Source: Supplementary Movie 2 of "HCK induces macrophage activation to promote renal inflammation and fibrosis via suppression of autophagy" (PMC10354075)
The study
The authors ask what the kinase HCK does in macrophages, including their polarization, proliferation and migration, in the context of kidney disease, using mouse bone marrow-derived macrophages (BMDMs), a macrophage cell line and mouse kidney injury models.

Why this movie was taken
It is one of four movies of the wild-type (WT), untreated group in a 3D random migration assay; other movies show HCK knockout and dasatinib-treated (HCK inhibitor) BMDMs. Cells were suspended in Matrigel in a glass-bottom chamber and imaged every 3 min for 10 h. Z stacks (30 µm steps) were projected and made 8-bit and thresholded; the first 15 images were removed. Single panel with the ImageJ TrackMate overlay: each circle marks one detected object counted as a cell; coloured lines are thought to be the movement tracks (the legend is cut off). No fluorescent marker is stated. No clock or scale bar is seen in the first and last frames; the 185 frames would span about 9.2 h if none were skipped.

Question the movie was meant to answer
How do WT BMDMs behave in a 3D matrix over several hours, and do they change position?

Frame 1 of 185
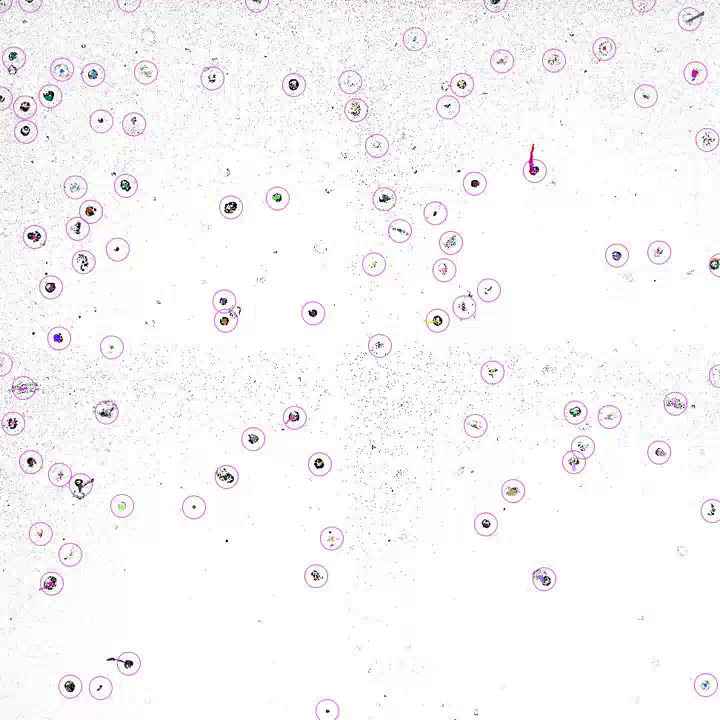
These are mouse bone marrow-derived macrophages suspended in Matrigel, a basement-membrane gel rich in laminin and collagen IV. To change position, a macrophage must push actin-driven protrusions into the mesh, then either squeeze through the pores or grip the matrix and digest a path. In earlier work on other macrophages, dense gels favoured the slower, adhesive and proteolytic mode, and HCK, a Src-family kinase of myeloid cells, supported it through podosomes, the actin-rich structures that hold and degrade matrix. These wild-type, untreated cells have HCK intact, so they set the baseline for the knockout and dasatinib movies. The assay is for random migration, so no imposed gradient should give them a shared direction.

At the start, the macrophages are dispersed through the gel, mostly single with a few close pairs. Many are compact and rounded, which suggests little spreading, although thresholding may erase thin protrusions. The fainter, speckled objects are probably cells out of focus, but some could be debris counted as cells. A few cells already carry track lines, pointing in different directions; because the overlay may draw a whole path at once, these cannot yet be read as past movement. Migration along the depth axis is lost in the projection.

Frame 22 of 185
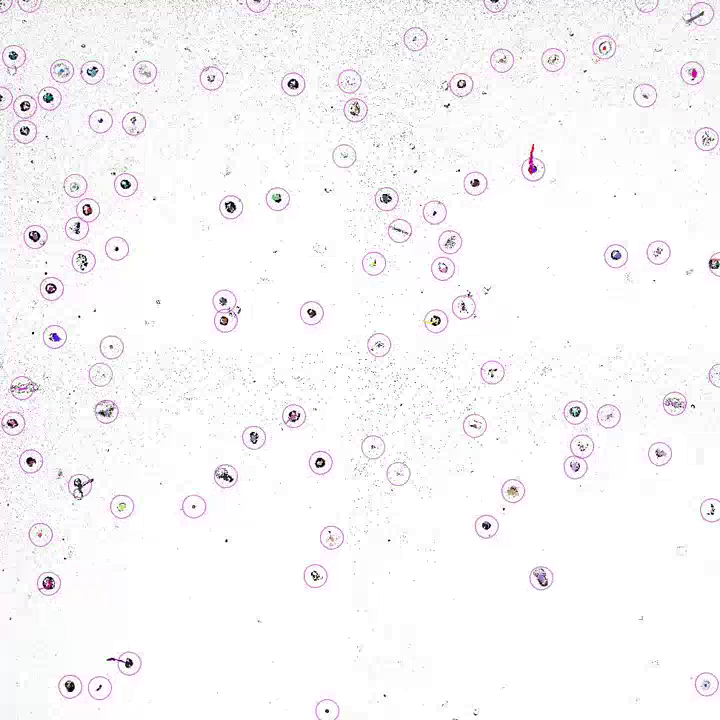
Over about an hour, the macrophages mostly hold position, changing shape slightly without translocating. Most bodies stay compact and end within a fraction of a cell width of where they began. A few creep a little: one near the left edge shifts unevenly leftward by about a third of a body width, and the lower cell of a close pair on the right edges away from its partner, in back-and-forth steps that settle about half a body width off. Both cells with the longest tracks stay where they started. Without a shared direction, these shifts argue against bulk gel drift; actin rearranging at the cell edge could move a cell's centre this far without real migration. Persistent confinement would fit slow adhesion and matrix digestion, but no podosomes or degradation can be seen here.

The longest tracks were already complete at the start and have not grown, supporting the idea that the overlay draws whole paths: those cells probably move later. Faint objects that gain or lose circles are unstable detections, not evidence of cells arriving or dying.

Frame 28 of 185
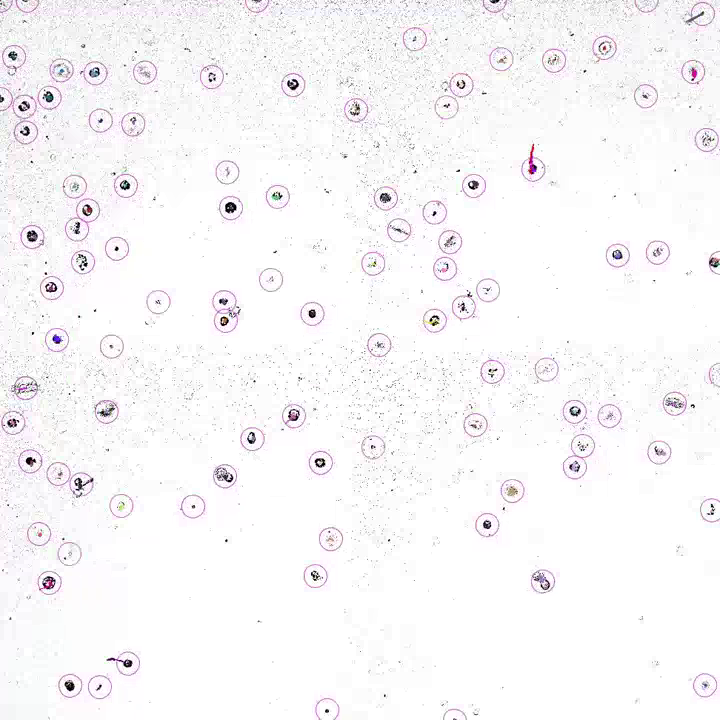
The macrophages stay essentially in place over these 18 minutes or so. Even the two cells with the longest tracks hardly move, so whatever travel those paths record falls outside this interval. The touching pair left of centre stays together. One cell near the left edge shifts slightly leftward, while the neighbour below it wobbles before edging right and down; both move only a small fraction of a body width.

The elongated object at the lower right looks more two-lobed by the end. That could be one macrophage remodelling its cortex, or two overlapping cells becoming easier to resolve; nothing here shows division. The pattern fits cells probing locally while the gel holds them, probably with actin turning over at their edges, but staying still does not show that they lack the ability to migrate. Slow matrix digestion remains a guess, and depth movement would be missed.

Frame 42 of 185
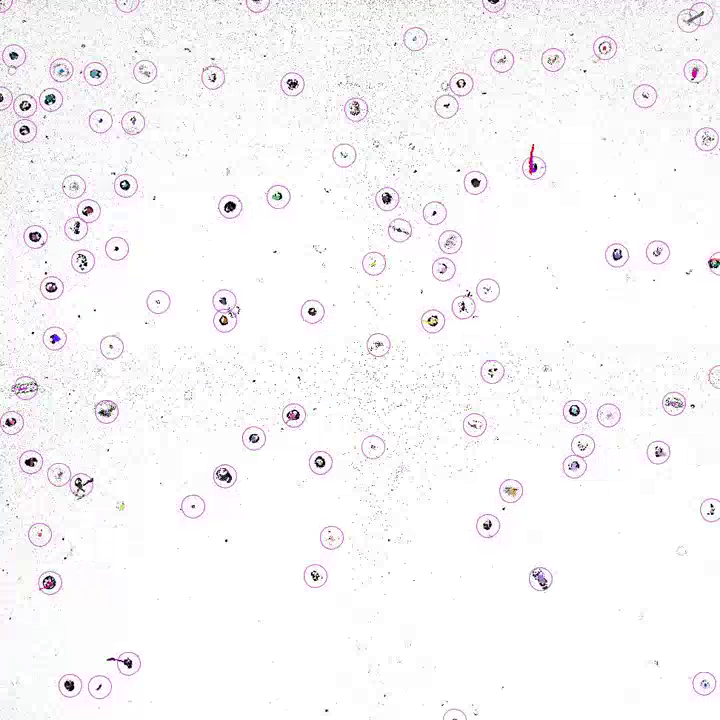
The macrophages still hold their places over these roughly 42 minutes, so about two hours in, the population remains largely confined, with local shape change rather than travel. Two cells near the left edge shift in opposite directions: one settles about a fifth of a body width toward the interior, while a tracked cell below it shifts slightly outward and ends with a more irregular outline. That could be a short protrusion, probably actin-driven, but it is too recent and too small to call migration. Opposed shifts again argue against bulk gel drift.

The lower-right object alternates between compact and elongated two-lobed outlines without separating. This weakens the idea of steady resolution into two cells; one macrophage reshaping, or changing focus and thresholding, remains possible. The touching pair left of centre stays together, and both long-track cells remain nearly stationary. Whether adhesion, tight mesh or low activity holds the cells cannot be told here.

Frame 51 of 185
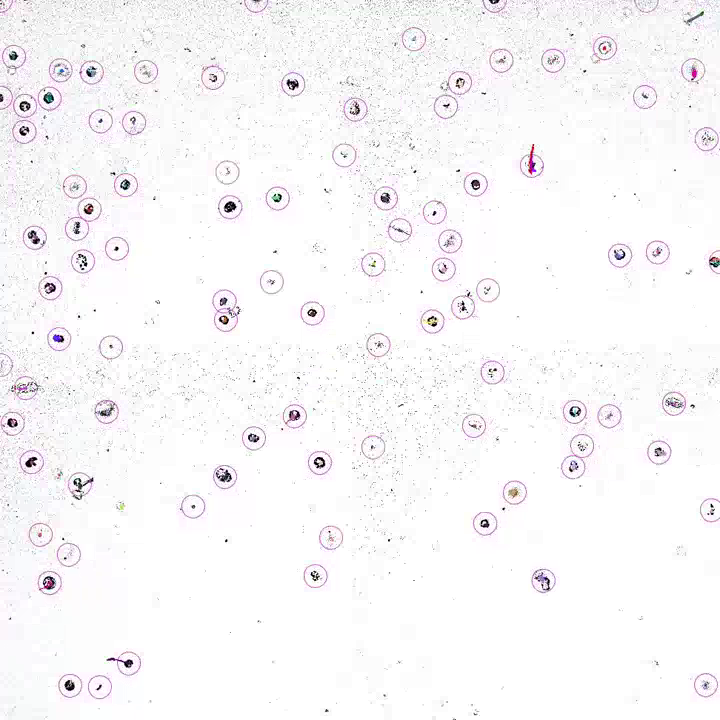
At about two and a half hours, the macrophages are still mostly confined, but one is making slow, cumulative progress. A cell right of the field's centre shifts slightly leftward again, and its detected centre now lies about half a body width from its start, in the direction of its drawn line. Repeated same-way steps make slow traction through the mesh more plausible for it than random reshaping. The upper-right long-track macrophage shifts up by about a quarter of a body width in the last few minutes, too recently to read as travel.

Other movements look like wandering on the spot. A tracked cell near the left edge shifts inward by roughly a third of a body width, which only returns it to about where it began. Lower right of centre, two neighbouring cells shift slightly in opposite directions, one to the right and the other to the left. The differing directions fit individual activity better than gel drift.

The touching pair left of centre and the lower-left long-track cell stay put. Another cell near the left edge looks two-lobed only at the very end, too late to call division or protrusion.

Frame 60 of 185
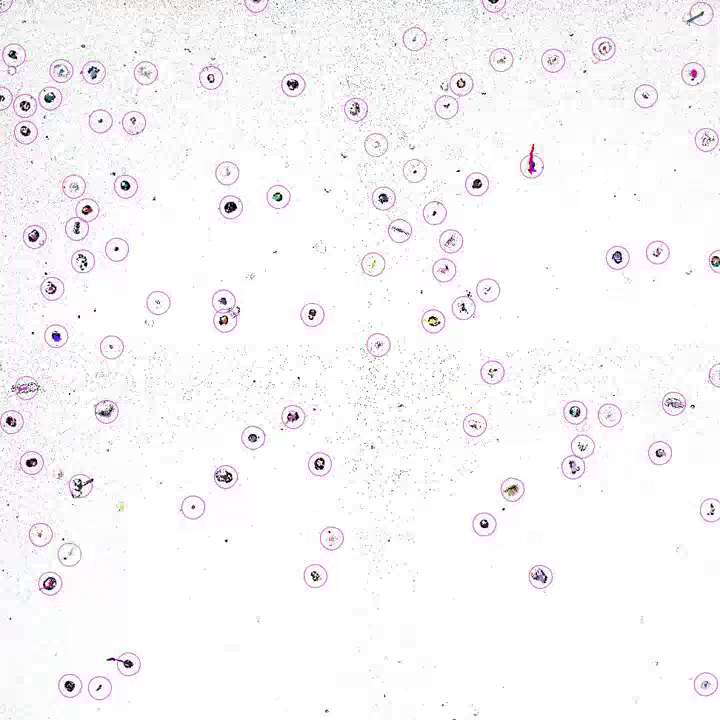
About three hours in, most macrophages are still reshaping in place rather than travelling. The cell near the left edge that had just become two-lobed returns to a single compact body within several minutes and stays that way, which argues against division. A brief change in the cortex could explain this, though a shift in focus could too.

At the lower right, the irregular macrophage becomes more compact while its centre moves slightly up and left. That fits drawing in one side of the body, probably by actomyosin contraction, but the shift is too small to show net migration. The tracked left-edge cell that had crept inward holds still for most of the interval, then moves back outward, so it is wandering around one place.

The cell right of the field's centre looks a little wider than the ring it was at the start, with its left edge ahead and its right edge nearly where it was; a front may be pushing out while the rear stays. The upper-right long-track cell keeps part of its small upward shift, while the lower-left one and the touching pair stay put. Weak traction and confinement by the mesh cannot yet be told apart.

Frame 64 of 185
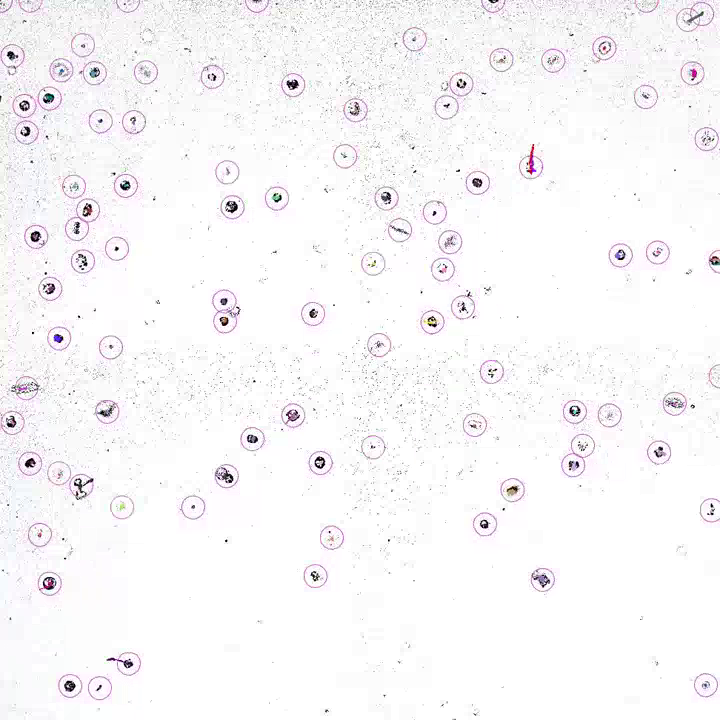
Over these 12 minutes or so, a little over three hours in, the macrophages remain confined and make only small local adjustments. The irregular macrophage at the lower right spreads out again into a less compact outline, and its centre drifts back down and right by about a quarter of a body width. This largely undoes its earlier shift, so that shift was not the start of a journey. Alternating extension and contraction of the actomyosin cortex would probably produce such back-and-forth movement, though changing focus could contribute.

A tracked cell near the left edge moves slightly inward and down toward the end, again within the small area it has been wandering over. A branched object lower on that side keeps its compact upper body and the paler lobe below it, present since the start; the lobe's edge only becomes more angular. This could be one cell's cortex shifting or two overlapping objects, and the straight rod against it may be debris. The upper-right long-track cell slips back down by about a quarter of a body width, losing most of its small gain, while the lower-left one and the touching pair stay put.

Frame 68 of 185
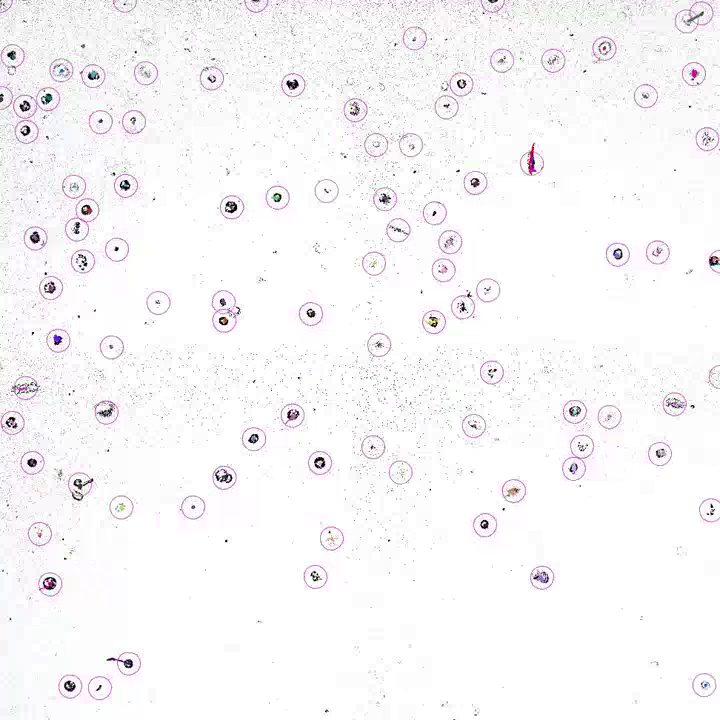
The macrophages remain confined over these 12 minutes or so, with outlines changing more than positions. The macrophage with the long track at the upper right is nearly still, then shifts up along its line by about a third of a body width in the last few minutes. This could be the beginning of travel, but one small step does not yet separate traction from a change in shape.

The lobe under the branched object at the lower left becomes rounded again, while the compact body above it stays. Its outline keeps changing without growing away from the body, so it does not act like a protrusion that leads a cell forward; a cortex rounding up, a neighbouring object or a focus change could look the same. The irregular lower-right macrophage also draws in a little, another reversal in its back-and-forth reshaping.

The other long-track cell and the touching pair stay put. Faint objects newly circled among the central cells were near the detection limit, so they are not evidence of arriving cells.

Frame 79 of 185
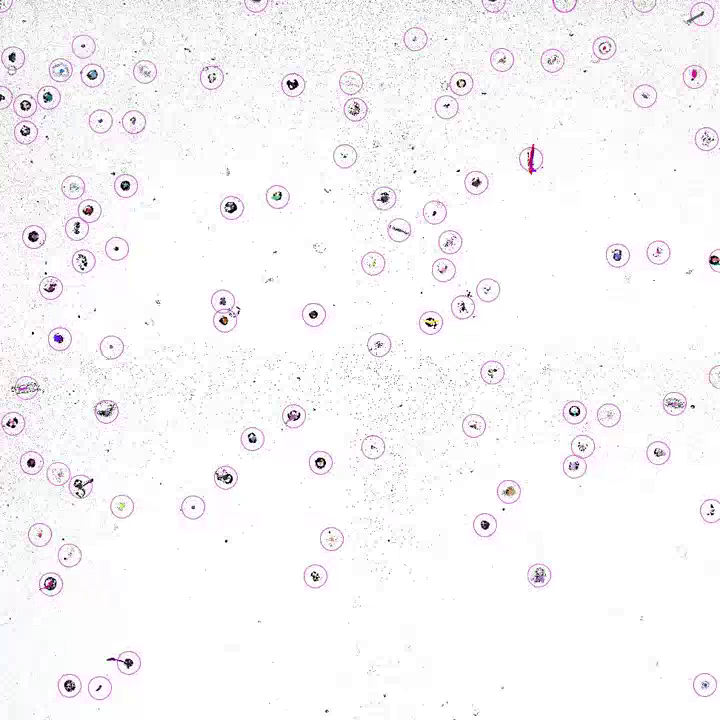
Just under four hours in, a few macrophages make small shifts that last, while most remain held in place. The upper-right macrophage with the long track continues up along its line, adding nearly half a body width within about 20 minutes and then holding, so it now sits about a full body width above where it started. Two consecutive intervals in the same direction make slow traction through the gel plausible, although its body has also lengthened along the line, so stretching contributes.

The cell right of the field's centre drifts left again by about a quarter of a body width and is now more than half a body width from its start, with a wider outline than before. It may be pushing a front out by actin polymerization and gaining footholds, but neither process is visible here. A speckled cell at lower right of centre is still at first, then moves leftward by a little under half a body width and stays there.

By contrast, a tracked cell near the left edge steps outward and soon returns. The irregular lower-right macrophage becomes rounder and shifts up and left only at the end, resembling its earlier reversible reshaping. The other long-track cell and the touching pair stay put.

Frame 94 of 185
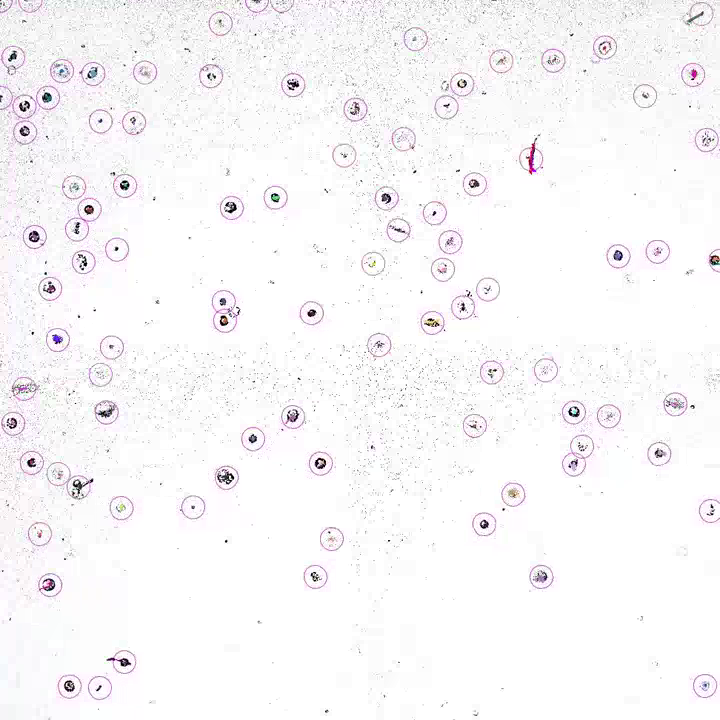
A little over four and a half hours in, the macrophage with the long track at the lower left begins to move after more than four hours of holding still. Its compact body starts to edge outward along its line about 12 minutes into this interval and goes faster in the last 20, covering roughly 0.4 of a body width, with its inner side clearing the start of the path. This supports the idea that the overlay draws paths in advance. The delay could mean a cell slowly gaining a foothold before pulling itself forward.

The upper-right long-track macrophage has stopped advancing, yet in the last 20 minutes a thin extension reaches upward beyond its line. It is probably an actin-driven protrusion probing the mesh, though an edge coming into focus could contribute.

The cell right of the field's centre is now clearly elongated along its path: its left end has advanced while its right end has barely moved, as if the front pulls out and the rear still holds. The speckled cell at lower right of centre shifts right and down late on, undoing its earlier step. The irregular lower-right macrophage again reverses its shape change. The touching pair and most other cells stay confined, so movement remains sparse.

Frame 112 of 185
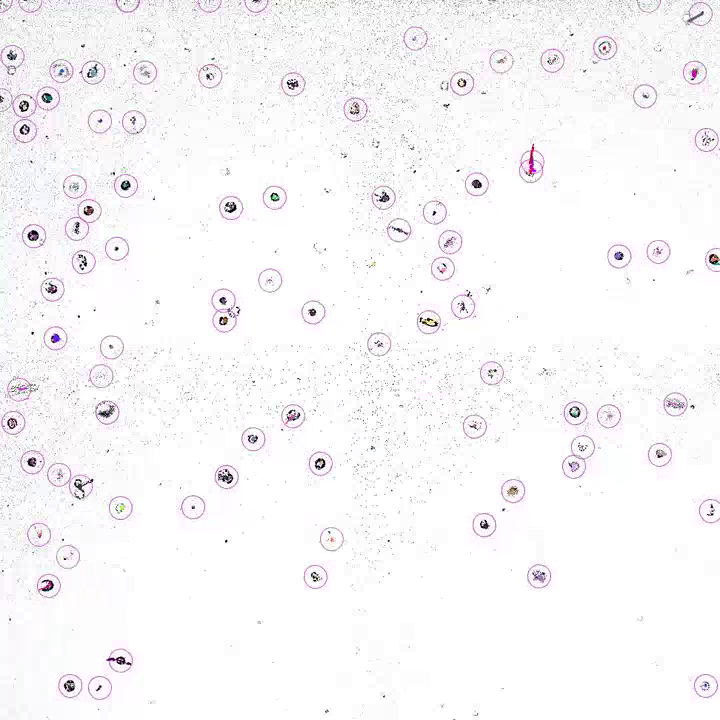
About five and a half hours in, the upper-right long-track macrophage first gains ground, then gives it all up. Its thin extension persists for over half an hour while its detected centre rises by about half a body width, so this was not threshold flicker. Within about ten minutes the extension then disappears, and visible cell material turns up at the lowest end of the line, around the cell's starting place. A front that failed to keep its hold, followed by actomyosin drawing the cell back along its own path, would fit, but much of the body also fades, so loss of focus is possible. The second circle there probably splits one cell's signal and is not evidence of division.

The lower-left long-track macrophage, by contrast, creeps on in the same direction, adding about a third of a body width in small increments and keeping a compact body; it is now almost a body width from its start. That persistence favours slow migration over simple reshaping, though adhesion and matrix digestion remain unseen.

A macrophage near the lower-left edge, round until now, opens on its outward side into a crescent during the first half hour and stays so: it is probably polarizing. The elongated central cell also shifts slightly left, while the touching pair and most others stay confined.

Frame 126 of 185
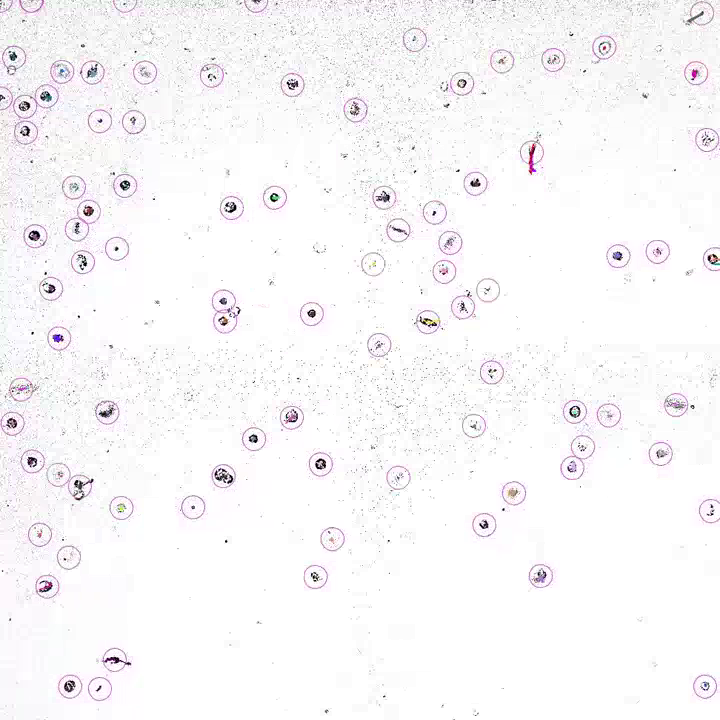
A little over six hours in, the upper-right long-track macrophage moves up its line again, and this time the body goes too. Its visible material sits at the foot of the line for about half of these 42 minutes; then its detected centre climbs by nearly two body widths within about ten minutes. Material now lies beyond the line's upper end, and the foot of the line is left empty, so a front stretching from a fixed rear does not explain it. So fast a run along ground just covered suggests a path that is already open, or a rear that holds only weakly; returning focus may add to it.

The lower-left long-track macrophage moves differently. It continues outward by about half a body width, more in the second half, and changes from a round body to one drawn out along its path. A third interval of same-direction advance strengthens the case for true, slow migration. In other work, macrophages digesting their way through dense matrix are elongated and protrusive (PMC4594015), which fits this shape, though grip and digestion remain unseen.

The crescent-shaped macrophage near the lower-left edge becomes a wedge with its narrow end outward and barely advances. The touching pair and most others stay confined.

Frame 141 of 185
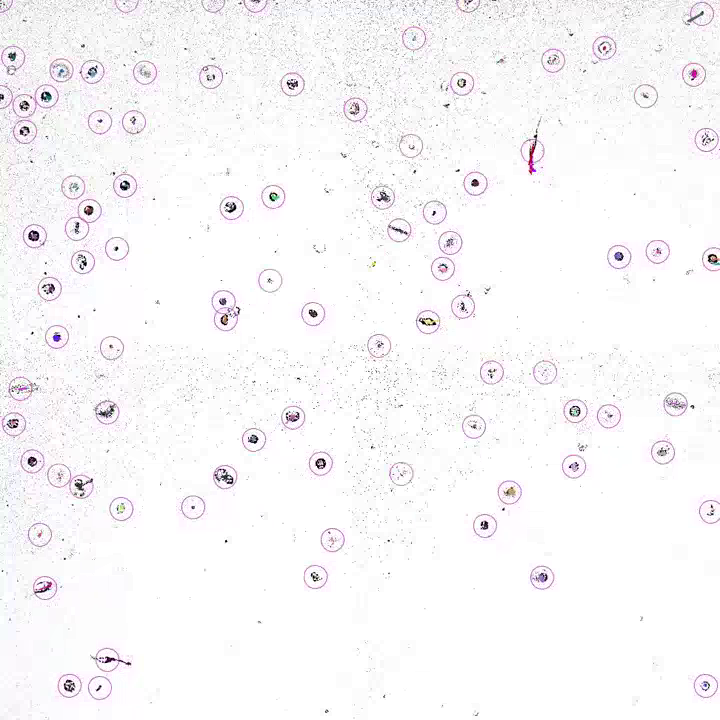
At about seven hours, the upper-right long-track macrophage stretches far into the gel from its new position. The broken material above its line becomes a continuous, thin process within about 20 minutes, its tip reaching nearly two body widths farther than before. The detected centre rises by about half a body width, then slips most of the way back while the process thins but stays out. The foot of the line remains empty, so the rear has come up with the body. The front is probably pushed out by actin polymerization, and it has lasted long enough to suggest a temporary hold.

The lower-left long-track macrophage makes its largest advance: its detected centre moves outward by roughly three quarters of a body width, with a thin extension ahead of it and a narrowing rear. Part of that is stretching forward, but the inner end also clears more of the path. A fourth interval of same-direction progress makes slow migration the best reading; adhesion and matrix digestion remain unseen.

The wedge-shaped macrophage near the lower-left edge also shifts slightly outward, its pointed end leading. One lower-right cell shifts slightly left, and the irregular macrophage nearby becomes compact again, another reversible change. The touching pair and most others remain confined.

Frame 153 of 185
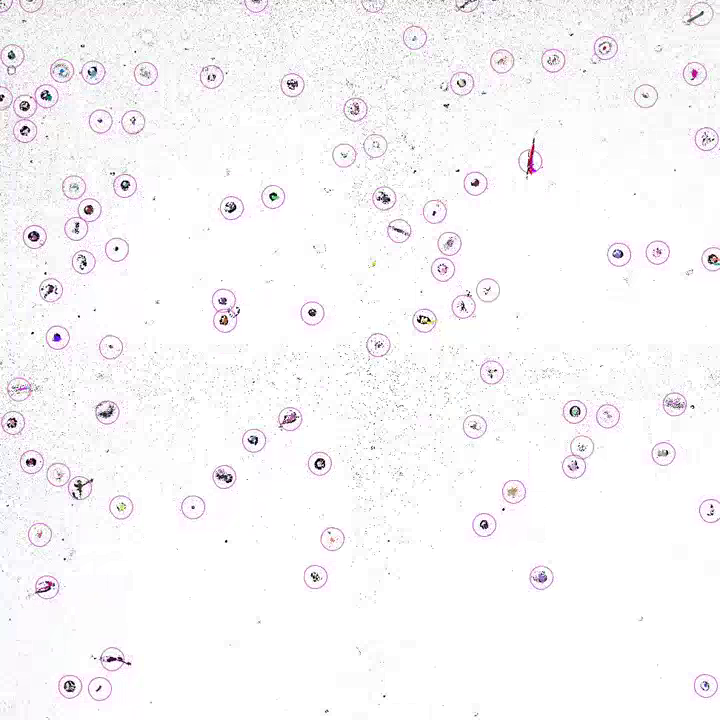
At a little over seven and a half hours, both active long-track macrophages lose ground. The upper-right one draws its long process back within about 12 minutes, and its detected centre slides down by about a body width, with dark material again near the foot of the line. This is a second return along the same path. A shorter upward process then regrows, with a fine projection below, so the cell now reaches both ways. Lost front adhesion followed by actomyosin contraction would probably produce this, although focus may exaggerate it.

The lower-left macrophage stops advancing. A lobe pushes out at its inner, trailing end within about 15 minutes, while its thin front extension stays out, broken and fainter; its detected centre moves back by nearly half a body width. Most of its progress remains, so its migration is intermittent.

The elongated central cell shows the opposite: its trailing right end draws in within about ten minutes while its left end stays forward, moving its centre about 0.4 of a body width left. After hours of stretching, the rear has caught up with the front, as expected if a trailing hold is released.

A tracked macrophage left of centre becomes elongated in the second half, with a short process toward its lower left, suggesting a newly polarized cell. The touching pair and most others stay confined.

